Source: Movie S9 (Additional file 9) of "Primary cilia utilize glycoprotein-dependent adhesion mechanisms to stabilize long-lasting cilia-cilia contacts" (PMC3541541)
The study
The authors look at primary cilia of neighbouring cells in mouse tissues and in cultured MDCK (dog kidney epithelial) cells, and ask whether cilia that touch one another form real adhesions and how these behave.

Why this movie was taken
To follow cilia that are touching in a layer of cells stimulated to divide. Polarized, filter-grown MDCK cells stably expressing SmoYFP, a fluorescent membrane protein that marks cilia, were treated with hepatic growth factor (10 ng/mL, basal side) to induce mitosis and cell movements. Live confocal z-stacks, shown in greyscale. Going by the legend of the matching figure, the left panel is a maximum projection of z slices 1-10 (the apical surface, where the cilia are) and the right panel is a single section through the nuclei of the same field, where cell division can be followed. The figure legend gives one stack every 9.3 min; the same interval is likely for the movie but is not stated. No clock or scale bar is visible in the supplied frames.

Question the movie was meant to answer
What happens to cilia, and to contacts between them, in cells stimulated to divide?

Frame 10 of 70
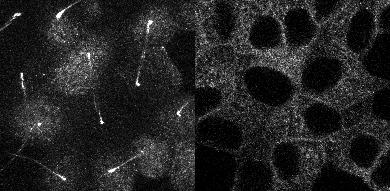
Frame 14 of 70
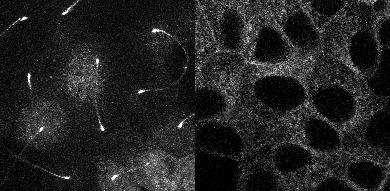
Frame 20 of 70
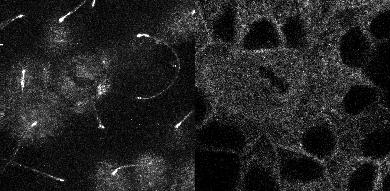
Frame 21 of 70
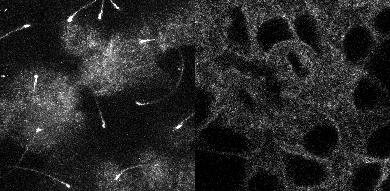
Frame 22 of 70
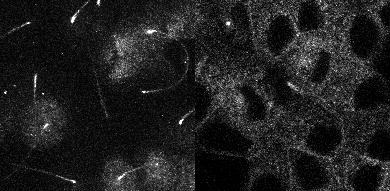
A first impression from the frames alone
A lasting cilium-cilium link changes its visible span in steps while its two bases stay about equally far apart. The pair starts as a nearly straight line. Between frames 10 and 12 it becomes a wide arch, which is seen through the neighbouring division until frame 44. By frame 46 it has become a sharper corner, with the upper cilium's faint distal end running past the meeting point. It ends as a gentle curve. Base spacing barely changes, so cell stretching does not explain the change. The quick transitions between long stable states suggest a contact that slips, or releases and re-forms at a new overlap, rather than a fixed tip weld. An arch tipping up or down would also change the projected length, and only this projection is available. Continuous sliding of adhesions along ciliary membrane would be a notable mechanism.

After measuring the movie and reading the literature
Two touching cilia shift where they stick
In one pair of neighbouring kidney cells, two touching cilia opened into a wide arch and later closed again with a free end showing past their meeting point, which suggests that the joint can move, although flat projections cannot separate this from tilting in depth.

The test that would decide this, tracing each cilium in depth with its own colour, cannot be run: only flat projections in one colour exist. What follows rests on one pair in Movie S9 and one similar event in Movie S3.

The observation holds. Traced base to base, the line is straight (60 px), opens to about 110 px between frames 11 and 12, stays there until about frame 42, drops from 98 to 78 px between frames 44 and 45 and ends at 55 px, while the bases stay 51-72 px apart. One correction: after frame 45 there is a steady decline and no further stable state.

Is the contact moving or the arch tilting? Cilia pairs here form arches that stand up from the layer, so tilt is a strong rival. A rigid arch tipping over is ruled out for frames 11-12, because the upper cilium's bright basal stretch turns from along the base line to nearly at right angles to it. Tilt with pivoting bases is not ruled out. The best evidence for a moving joint is a faint free end running past it: 12 of 16 frames from 45 to 60, 0 of 20 frames from 24 to 44. Artificial tails added to arch frames score above the cut. In S3 a lasting node shows one arm falling from 127 to 67 px within two frames, with base spacing little changed (151 and 141 px).

Three measurements go against the simple reading. A tail pointing straight up would be missed, and a bright dot on the arch in 10 of 12 frames from 12 to 24 might be one; it is less frequent later, when the tail is still not seen. After frame 45 both arms shorten, whereas zipping of the lower cilium onto the upper should lengthen the upper arm. Brightness does not prove an overlap zone.

The preferred reading is that the membranes partly peeled apart and met again elsewhere (probability 0.55 at frames 44-45, 0.4 at frames 11-12). Sliding, peeling and release with re-adhesion cannot be told apart at about 9 min spacing, and the cause is untested. Continuous sliding is not shown.

The source paper pictures this pair, unmarked, in Fig 5A without discussing it. It reports zipping during formation (Fig 3B) and draws maintenance without relocation (Fig 6). Zipping and unzipping are known for axons, and membrane-driven gliding for algal flagella. What may be new is narrow: an established cilium contact that relocates.

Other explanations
1. Tilt of a fixed contact, with or without pivoting at the bases. For: arches stand up in z (S1); both arms shorten together after frame 45. Against: turning a rigid arch about its base-base line cannot move a point along that line, yet the upper cilium's bright basal stretch lies at 77-96 degrees to it in frames 12-41 and at 2-12 degrees in frames 1-11, so a rigid tip-over fails; tilt plus pivoting does not. The new free end needs it to have been hidden in z for 20 scored frames. Probability 0.3 as the whole story at 44-45, 0.5 at 11-12.
2. Release and re-adhesion between frames 9 min apart, a form of relocation. Not separable from peeling or sliding; within the relocation probability, about half.
3. Motor-driven continuous sliding. No mark on a shaft could be followed; the dot is short-lived and unidentified. Untested; probability about 0.1.
4. Growth or shortening of a cilium. Upper cilium about 72 px with its tail in frame 1 and about 77-82 px in frames 45-60, by hand; lower cilium's full length unknown. Probability 0.1.
5. Stretching by cell movement: spacing changes are too small. Below 0.05.
6. Crossing in projection without adhesion in frames 45-70: the bent lower cilium turning into the upper shaft argues against it, not decisively. Probability 0.1.

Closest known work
Nearest is the source, PMC3541541 (opened): same cells; contacts last hours to days and zip up from a point to an overlap. Left as new: apparent reopening and relocation of an established contact without separation.
- PMC3541542 (opened, commentary): restates zipping up; nothing on rearrangement.
- PMC5478281 (opened at passages): axon shafts zip and unzip by adhesion against tension; same geometry, different structure, forces measured.
- PMC3679542 (opened at passages): Chlamydomonas flagella glide by IFT motors pulling on adhered glycoproteins; the machinery sliding would need, but on surfaces.
- PMC13732483 (opened at passages): stereotyped cilium-cilium contacts in C. elegans; no live relocation in the passages read.
- PMC11502866 (opened at passages): static cilia-cilia contacts in beta cells.
- PMC7759384 (abstract only): N-glycans in flagellar adhesion.

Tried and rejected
- Doubled brightness as a marker of overlap: a trend on one side only, not decisive.
- First tail test without flank subtraction: false hits on bright cytoplasm in frames 3-17; replaced.
- Bright dot as a shaft mark: frames 12-24 mainly, identity unknown, and it may be an end-on tip.
- Pure zippering for frames 45-70: not supported, since the upper arm also shortens.
- Failed traces: S9 frames 6, 7, 42; S3 frame 116, not used.
- The lower-left pair in S9 also goes from a crossing to an arch, but it leaves the field and its bases were not measured, so it is not counted.
- Micrometre conversion: no bar length in the Fig 5 legend.

